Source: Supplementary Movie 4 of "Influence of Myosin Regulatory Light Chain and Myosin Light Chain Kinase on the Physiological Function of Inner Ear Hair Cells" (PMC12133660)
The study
The authors apply inhibitors of non-muscle myosin II and of myosin light chain kinase (MLCK) to hair cells dissected from the bullfrog saccule, and test what these proteins do in the mechanics of the hair bundle, the sensory cluster of stereocilia on top of each cell.

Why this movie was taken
It is the control recording, labelled "Before treatment", of a set filmed before, during and after exposure to MLCK inhibitor peptide 18. The saccule sits in a two-compartment chamber (perilymph below, endolymph above); the overlying otolithic membrane has been removed and no stimulus is described. Single grey-scale panel, light microscopy through a 60X water-immersion objective; no fluorescent marker is described, so brightness reports only optical contrast. The bright features are not individually labelled. High-speed camera, stated as 1000 frames per second and 8 s duration; many frames in the file are repeats, so the real time per file frame is unsure. No clock or scale bar.

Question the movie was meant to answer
What, if anything, does the untreated hair bundle do over time without applied stimulation?

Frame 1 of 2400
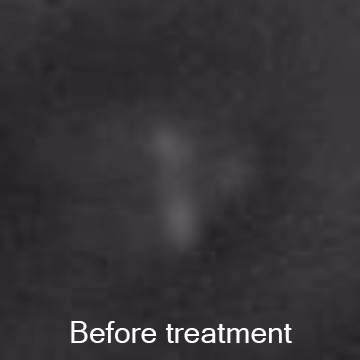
The hair bundle filmed here is the mechanical sensor of a saccular hair cell, and in this control it still has its normal myosin light chain kinase (MLCK) activity. In bullfrog saccule, each bundle is known to hold several dozen actin-filled stereocilia in rows of rising height beside a kinocilium. Tip links join neighbouring stereocilia: tilting toward the tall edge tightens them and opens transduction channels, so potassium and calcium enter from the endolymph. Calcium-dependent adaptation and myosin motors, probably myosin-1c, then reset the tension. With the otolithic membrane removed, this feedback against the bundle's negative stiffness can drive spontaneous oscillations, typically 20-100 nanometres (PMC3313926) at roughly 5 to 100 Hz (PMC12800259).

MLCK phosphorylates the regulatory light chain of non-muscle myosin II, promoting its contractility. The study asks whether this pathway also sets bundle mechanics, perhaps through tension in the apical actin that anchors the stereocilia; this recording is the baseline for peptide 18.

The elongated bright structure with two denser ends is very probably the tallest row of stereocilia seen from above, and the fainter round spot beside it the kinociliary bulb: bullfrog bundles look just like this in other top-down recordings (PMC3313926). That would make the line from the row to the bulb the sensitive axis, with the tall edge on the bulb's side. A single frame gives position only, so whether the bundle is quiet or oscillating is still open.

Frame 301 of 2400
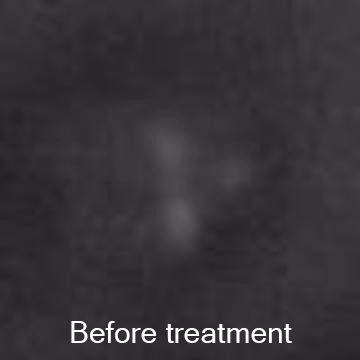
The bundle oscillates by itself. It swings toward the probable kinociliary bulb and back four times, with forward phases at about frames 13-41, 81-117, 157-181 and 237-269, and ends the interval in the back position where it began. No stimulus is described, so the energy for repeated swings must come from the cell. Each one covers about a tenth of the row's blurred width, easily missed when frames are compared singly.

Both ends of the row move together across its long axis, as expected for stereocilia tied into one unit, and the faint spot moves the same way at the same time. That supports its identity as the kinociliary bulb and makes the swing run along the sensitive axis. In other bullfrog work, movement toward the kinocilium corresponds to channel opening (PMC12800259), so each forward swing probably marks a burst of open channels and each return their closing, although this recording reports only position.

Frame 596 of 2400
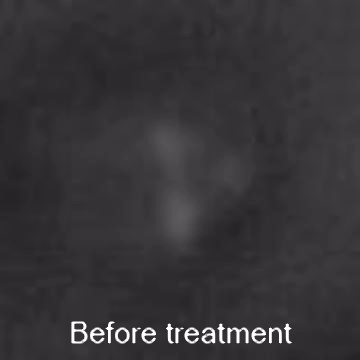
The oscillation continues with four more forward swings, at about frames 317-341, 381-409, 461-481 and 521-557, so it is a sustained rhythm rather than a transient. The interval begins and ends with the bundle in its back position, so these two end frames look alike despite the movement between them. Successive swings start some 60 to 80 frames apart, near 4 Hz if the file spans the stated 8 s. That is slow for this organ but not outside what has been studied: one bullfrog study required healthy bundles to oscillate above 4 Hz (PMC3591416).

The bundle spends longer back than forward and crosses between the two quickly. Such two-position switching is expected from negative stiffness: opening channels slacken their own tip links, so the bundle cannot rest midway and jumps between a mostly closed and a mostly open state. The adaptation motors then probably shift the tension until the occupied state becomes unstable. For the peptide 18 comparison, the baseline is therefore this active rhythm around a stable mean position.

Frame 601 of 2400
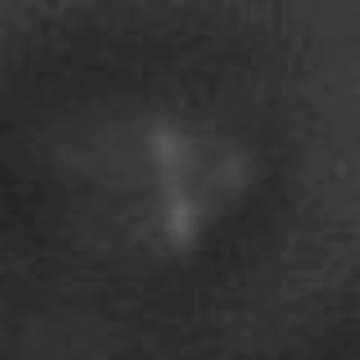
The bundle rests in its back position across this short step, between one forward swing and the next, so its two ends and the bulb keep nearly the same arrangement. In the cycle this is the phase when most channels are probably closed and the adaptation motors are climbing to restore tip-link tension. The bridge between the ends looks more continuous and a tiny faint spot shows up off to one side, but the whole image texture is renewed at the same moment, so neither is evidence that stereocilia rearranged.

The "Before treatment" caption disappears here, most simply because a title ended. The bundle's position runs on without a jump in the same phase of its cycle, as expected if the recording is continuous, and nothing here shows that peptide 18 has been added.

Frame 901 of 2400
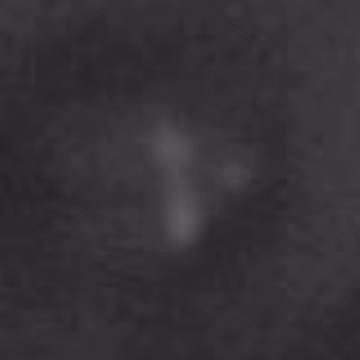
The bundle completes four more cycles, swinging toward the bulb at about frames 613-637, 677-713, 757-785 and 833-861, and at the end it has just begun moving forward again. The steady repetition at nearly constant size says that channel gating and adaptation are feeding energy back into the bundle cycle after cycle.

The waveform shows two speeds. The bundle typically jumps forward within about ten frames, some 30 ms if the file spans 8 s, and creeps a little further forward; it then falls back about as fast and creeps further back before the next jump. This is the form expected of a relaxation oscillation. Calcium entering through open channels would let the motors slip and slacken the tip links, giving the forward creep until the channels reclose; the motors would then climb and pull the bundle slowly back until the channels reopen. The timing fits that scheme, but neither calcium nor motor activity is reported here.

The bulb's changing outline is probably image noise, since its mean position still follows the bundle.

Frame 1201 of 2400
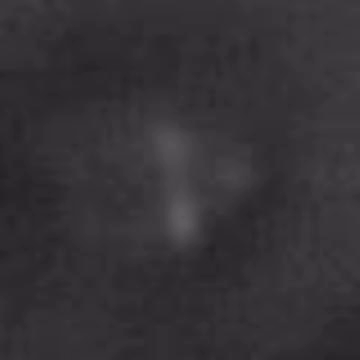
The bundle swings forward at about frames 905-933, 977-1009, 1053-1081 and 1125-1157, and a fifth forward jump is under way at the end, which is why it now sits nearer the bulb. The two ends keep their spacing and move together in every cycle, so the untreated stereocilia behave as one unit, as expected if their lateral links and actin rootlets are intact. Tip links are probably intact as well, because oscillation depends on them: in frog bundles, cutting them with a calcium chelator abolishes it (PMC7720144).

The epithelium away from the bundle does not share the movement, which is concentrated at the stereocilia and the bulb. That argues against vibration of the whole preparation and for a force made within the bundle. The bulb spreads and fades at the end, probably through noise or slight defocus. Halfway through the file, the control gives a steady mean posture with a sustained spontaneous oscillation around it.

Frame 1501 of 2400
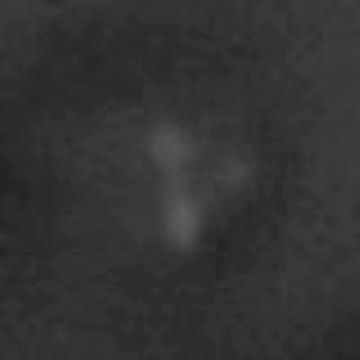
The rhythm persists: the bundle is in the forward position at about frames 1201-1229, 1273-1301, 1337-1373, 1413-1441 and 1477-1509, and at the end it is on its way back from the last of these. The sideways offsets therefore reverse because the bundle is cycling, and the mean posture holds because each forward phase is followed by a return.

Swings start 64 to 76 frames apart and keep nearly the same size. A constant size with small differences in timing fits a cell-driven limit cycle, in which the geometry of gating sets the distance while thermal and channel noise nudge the moment of each jump.

The upper end looks rounder and the bridge below it fainter, but both have varied this much before, so they do not show stereocilia separating. The bulb becomes compact again in the same place, which favours noise or slight defocus over a structure coming loose.

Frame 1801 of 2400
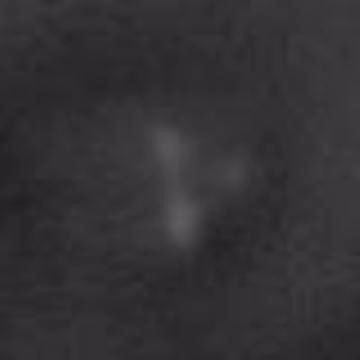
The bundle returns from the previous swing and makes four more, at about frames 1553-1577, 1621-1645, 1693-1717 and 1781-1801, and is returning again as the interval ends. Its resting posture is thus the average of an active cycle, with no sign of a lasting change in tip-link tension or the stereociliary pivots. The upper end's narrower look and the bulb's alternation between diffuse and compact stay within their earlier variation.

Thermal agitation cannot account for these swings: with a stiffness near one millinewton per metre, reported for some frog saccular bundles, it would move a passive bundle by only about two nanometres. Here each swing is about three per cent of the row's length, probably around a hundred nanometres if the row is a few micrometres long, although no scale bar confirms it. Movement so large and regular needs metabolic energy, most likely spent by the adaptation motors and by the pumps that keep the calcium gradient.

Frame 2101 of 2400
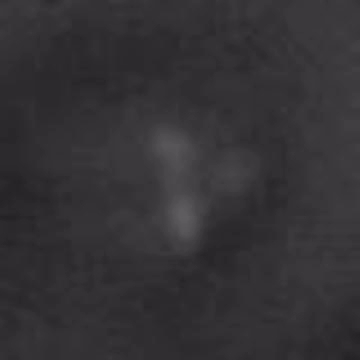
The bundle swings toward the bulb at about frames 1857-1881, 1929-1953 and 2005-2029, and a fourth forward phase begins near 2093, so the last sample catches it close to the bulb. That final offset is a phase of the cycle rather than a new balance of tip-link tension. The narrower lower end, broader upper end and diffuse bulb match earlier fluctuations and do not show stereocilia regrouping.

The two-compartment chamber matters here: in other frog saccule work, bathing the bundles in low-calcium endolymph while perilymph covers the cell bodies keeps them oscillating (PMC7720144). Low apical calcium keeps a useful share of channels open at rest and lets each burst of entry drive adaptation strongly. The unbroken rhythm suggests that the cell is healthy and its transduction machinery working, which is what a baseline for peptide 18 needs.

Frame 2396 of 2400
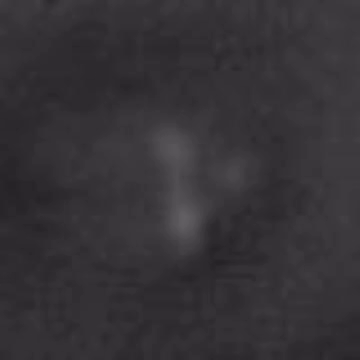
The bundle keeps oscillating to the end. It returns from a forward phase by about frame 2117, swings forward at 2157-2189, 2249-2269 and 2309-2333, and is forward again at the last sample, where the movie happens to stop. Its two dense ends shift together each time, as a cohesive bundle would when channel gating and adaptation motors push it back and forth across its negative-stiffness region.

The cycles here start from 60 to 92 frames apart, as irregular as any in the recording, while the swings keep their size. Noise in channel gating would probably time the jumps unevenly in this way without changing the distance between the two states. The control thus ends with a stable mean posture and a clear spontaneous oscillation around it. It cannot by itself show what MLCK contributes, but the rate, size and shape of this rhythm are what peptide 18 would have to change.

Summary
A saccular hair bundle turns tilt into current: tip links pull transduction channels open, potassium and calcium enter, and calcium-dependent adaptation resets the tension. In frog saccule, this feedback acting with negative stiffness makes unstimulated bundles oscillate (PMC7720144). MLCK, by activating non-muscle myosin II, might tune the apical actin beneath the bundle, which peptide 18 would test.

Here the untreated bundle, seen as an elongated row of tall stereocilia with two dense ends, oscillates throughout. It jumps toward the neighbouring spot, very probably the kinociliary bulb, and back again, starting 33 forward swings in the file. They begin about 74 frames apart (range 60-92), or about 4 Hz if the file spans the stated 8 s. Each swing is about three per cent of the row's length, and the bundle spends a little over a third of the time forward. The two ends move as one, the bulb moves in phase, and the epithelium around them stays still. The mean posture holds, and the stereocilia neither splay nor collapse. The caption vanishes at frame 601 without breaking the rhythm.

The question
The movie answers this clearly: without applied stimulation the untreated bundle oscillates spontaneously around a stable mean position. Compare frames 1, 61 and 301 (back) with 21, 101, 169 and 2396 (forward). Frames sampled tens of frames apart catch it at scattered phases, so the movement is easy to mistake for noise. Stillness of the surrounding epithelium and the fast-then-slow waveform argue against vibration or drift. Amplitude in nanometres is not known, because there is no scale bar, and the frequency depends on the file's true timing. MLCK's contribution cannot be judged from this control alone. In the companion recordings, this side-to-side rhythm is not detectable 15 min into peptide 18 and is present again after washout, which suggests that the peptide reversibly suppresses it.

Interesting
First, the waveform has two speeds: a fast jump each way, a small further creep forward while forward, and a slower creep back while back. This could mean that motors slip while calcium enters and climb when the channels are closed. Confidence is moderate, because the pattern is clear only after averaging cycles. Changing endolymph calcium, or blocking channels with gentamicin, should alter or abolish the creeps.

Second, the bulb moves in phase with the stereocilia but appears to travel only about two thirds as far. This could reflect a compliant attachment of the kinocilium, or simply its faint, blurred image. Confidence in the shared movement is high, in the smaller swing low. Tracking bulb and stereocilia at several focal planes would test it.

Third, the swings vary in timing more noticeably than in size. This could mean that gating geometry fixes the distance between open and closed states while noise times the jumps. Confidence is low to moderate. A longer record at every camera frame, compared with a noisy relaxation-oscillator model, would test it; the same analysis under peptide 18 would show whether MLCK acts on timing, size or both.

